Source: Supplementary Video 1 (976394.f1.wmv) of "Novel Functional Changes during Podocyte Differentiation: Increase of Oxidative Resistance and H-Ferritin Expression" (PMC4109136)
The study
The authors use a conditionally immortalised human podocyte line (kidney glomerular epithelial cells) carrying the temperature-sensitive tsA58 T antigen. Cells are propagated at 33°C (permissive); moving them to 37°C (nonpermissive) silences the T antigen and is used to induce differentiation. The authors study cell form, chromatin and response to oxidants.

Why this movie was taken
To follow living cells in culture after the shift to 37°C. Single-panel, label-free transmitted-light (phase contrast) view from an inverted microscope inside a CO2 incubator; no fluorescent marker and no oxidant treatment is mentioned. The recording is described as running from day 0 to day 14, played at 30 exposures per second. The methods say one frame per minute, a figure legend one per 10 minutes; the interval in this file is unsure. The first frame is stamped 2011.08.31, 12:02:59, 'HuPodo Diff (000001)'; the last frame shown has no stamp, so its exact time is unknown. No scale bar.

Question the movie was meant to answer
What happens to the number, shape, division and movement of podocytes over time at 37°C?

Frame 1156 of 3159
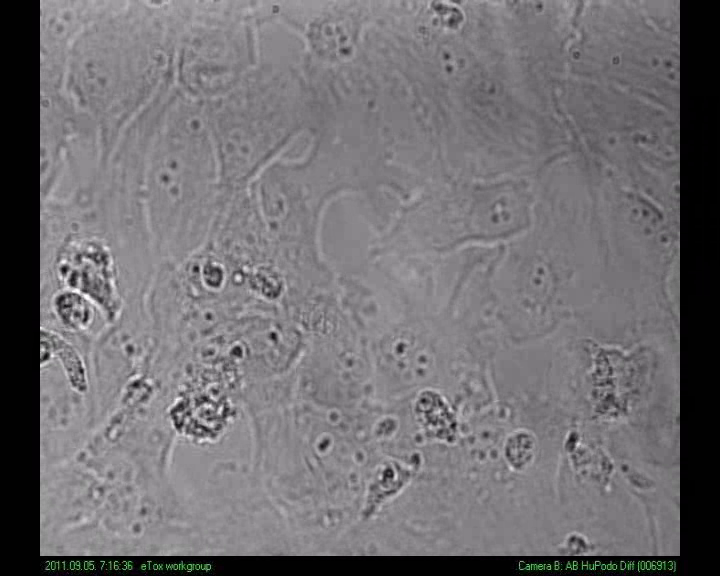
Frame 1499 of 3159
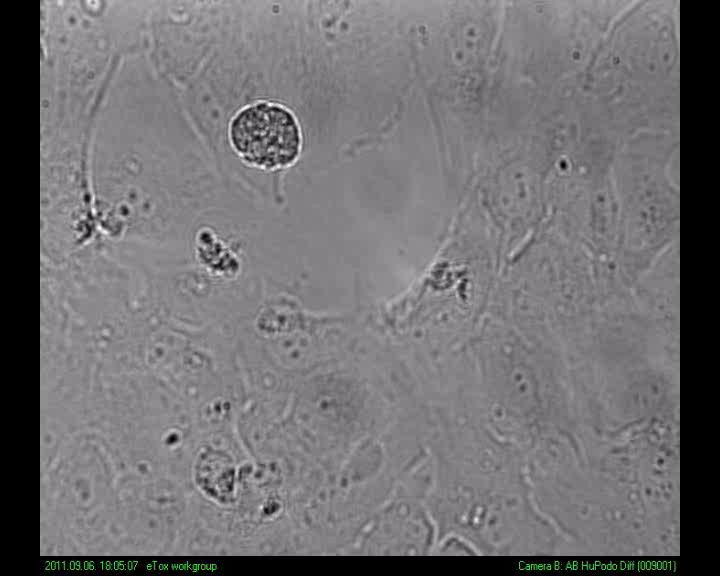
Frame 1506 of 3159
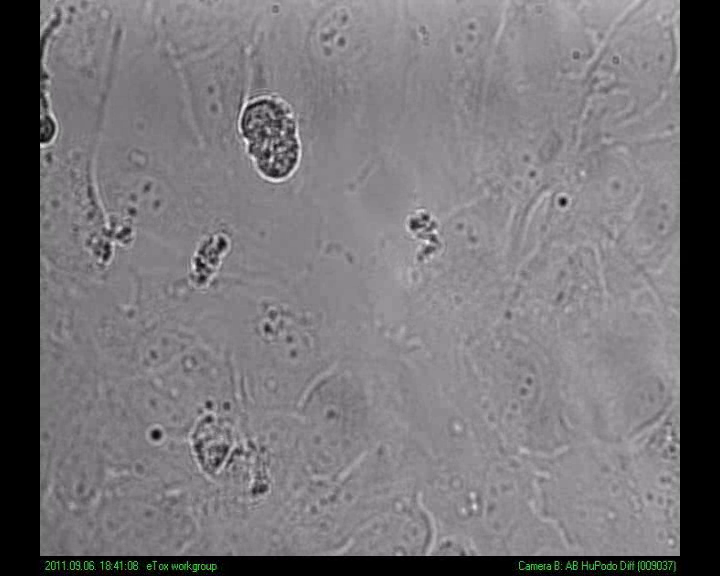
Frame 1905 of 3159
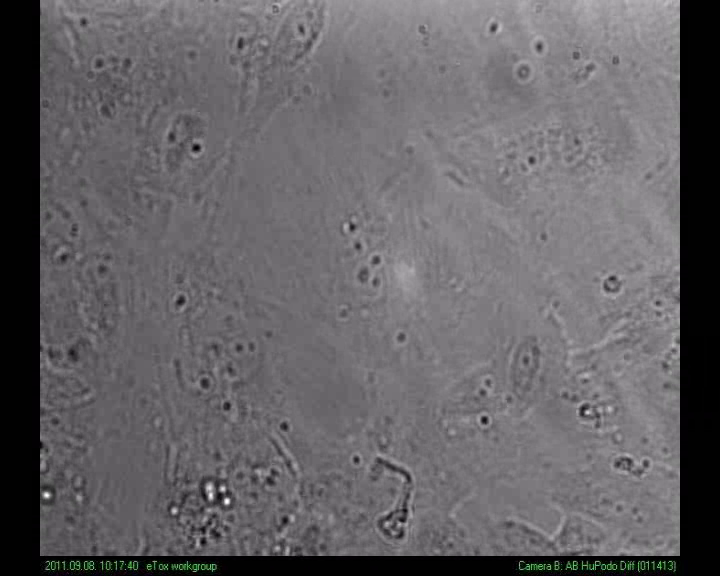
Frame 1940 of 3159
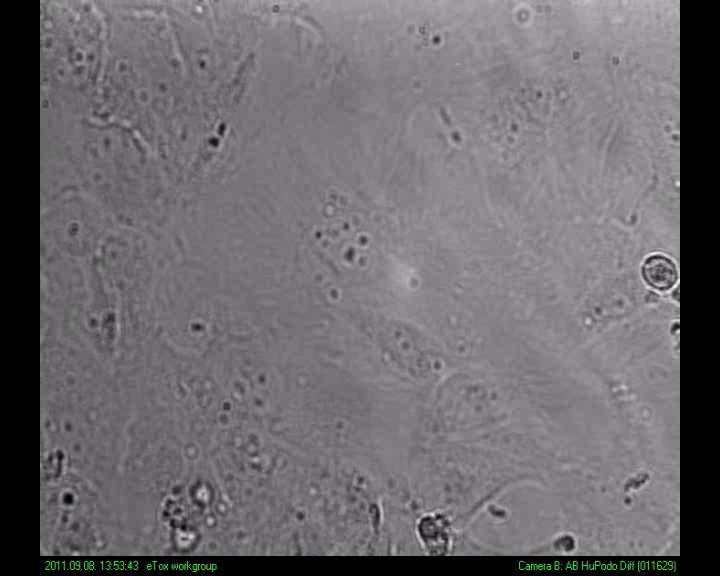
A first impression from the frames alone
The long-lived lobed giant becomes a much smaller sphere. Seen: at frame 1499 the near-round body is roughly 1.5 times as wide as the dividing spheres of frames 271 and 358, which for spheres means about three times the volume. Frame 1444 shows side-by-side lobes each close to ordinary round-cell width. At 1534 the presumed same body is a flat cell with a denser rounded granular part at one end, and by 1624 the sphere is only of ordinary size. The notes mention a smaller sphere but not the volume problem. Inference: a single cell should not lose this volume simply by rounding. The giant may have been two or three adhering cells, a cell-in-cell pair, a polyploid cell that left a flattened part behind, or the tracking changed identity.

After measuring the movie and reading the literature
Lobed giant is two cells that later part
The one "giant" cell that seems to shrink is two rounded cells, probably newly divided sisters, that cling together for about 15 hours until one flattens and moves off, leaving the other as a normal-sized sphere.

Limits first: one event, one focal plane, no nuclear or membrane label, samples 36 min apart. Whether the partners are sisters, whether one ever enclosed the other, and why they stayed round cannot be tested here.

The finding asks how a lobed giant could become a sphere of far less volume. The answer is that it is two cells and one leaves. The body was followed in 80 of 80 kept frames from 1375 to 1849, so a swap is unlikely. It enters at 1375 as two bodies on a narrow neck, each with a dark bar like a chromatin plate. It then shows two lobes or a cleft in 17 of 24 kept frames to 1519; in 7 it looks round, elongated or irregular. The first reader's key frame was a round view. There its diameter is 1.25 times that of the mitotic sphere of frame 271, or 1.24 and 1.34 times two references by a second method: about twice the volume, not three times.

Between 1519 and 1525 the bright-rimmed area falls from 4537 to 3158 px. A flat sheet with two bright vesicles spreads in place, and by 1597-1639 a small spindle cell with those vesicles moves away from a sphere of ordinary size. The sphere lasts to 1843, about 47 h after 1375.

Two results go against a simple story. Each lobe is as large as an early mother cell, so if these are sisters their mother was about double size; hypertrophy is reported by the paper, but two unrelated cells remain possible. And a slowing of respreading with differentiation is not supported: 3 of 4 early pairs flattened within about 36-72 min, but near the fourth a cell re-rounded for about 7 h.

At 1537-1543 the round cell loses its bright rim within one outline before reappearing. Brief engulfment and release is possible; overlap or flattening is simpler. Release of inner cells is known in MCF7, mitotic entosis in other epithelia, and unequal respreading of daughters in MCF10A, the nearest match.

The source paper says mitotic cells detach for a while before daughters adhere again, and does not describe this event. Its Fig 2a "Day 10" panel appears to show the body unmarked, matching frames stamped about day 6.4.

Overall: an ordinary explanation for the lost volume, with one long-delayed, unequal respreading as a modest remainder.

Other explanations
1. Change of identity. Against: no gap in 80 of 80 kept frames. 36 min steps remain. About 0.02.

2. One polyploid giant that sheds a flattened part. For: near-round at 1501; large lobes. Against: lobed in 17 of 24 frames; the part that leaves is a motile spindle cell with dark nucleolus-like dots. About 0.05. An enlarged mother dividing into two large daughters is compatible with the main account.

3. Transient cell-in-cell with live release. For: at 1537-1543 the round cell loses its rim and lies in one common outline, then is bright at the edge by 1549-1561. Against: overlap, or brief flattening of both cells, looks the same in one plane; no vacuole resolved. About 0.12, on top of the two-cell account.

4. Two unrelated rounded cells adhering. For: lobe size. Against: neck and paired bars at 1375. About 0.2.

5. True shrinkage. The sphere falls only about 10% in area from 1585 to 1813, too little.

6. Focus or halo artefact. Shifts outer areas but cannot create two bodies that separate.

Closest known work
Nearest: PMC7614879 (opened, passages; Ganguli 2023). MCF10A daughters respread unequally in 37% of Ras-V12 divisions, against at most 2.5% of controls. Same: one daughter spreads before the other. Differs: Ras-driven, counted over many divisions; no 15 h floating doublet in the passages read. Left as new: one instance in a podocyte line, with a much longer delay.

PMC5505699 (opened, passages; Durgan 2017): mitosis-driven entosis, including daughters engulfing each other. Differs: internalisation proven; here not.

PMC5624876 (opened, passages): entosis in adherent MCF7 cells; inner cell exited in 4 of 13. Same: the look of the exit at 1543-1561. Differs: traced stages and confocal/EM evidence.

PMC3624791 (opened, passages): review, podocytes that enter mitosis fail cytokinesis and detach. Differs: here one partner respreads.

PMC8645964 (search hit, not opened): review naming entosis among podocyte death routes.

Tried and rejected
- One giant losing volume: rejected by lobes in 17 of 24 frames and by the cell seen leaving.
- Swap of identity: rejected by the complete track.
- "Late divisions respread slowly, early ones fast": not supported. After the early division at 355-361 both cells had flattened by 367, but a cell at that spot rounded up by 385 and stayed round to 457, about 7 h, before spreading at 463. Its identity is uncertain.
- Late group at 1759-1849 as a replicate: rejected, extra body and field edge. Clump at 2125-2185: origin unknown.
- Radial edge finder: unreliable.
- Searches for podocyte cell-in-cell and delayed podocyte respreading: no matching live record.

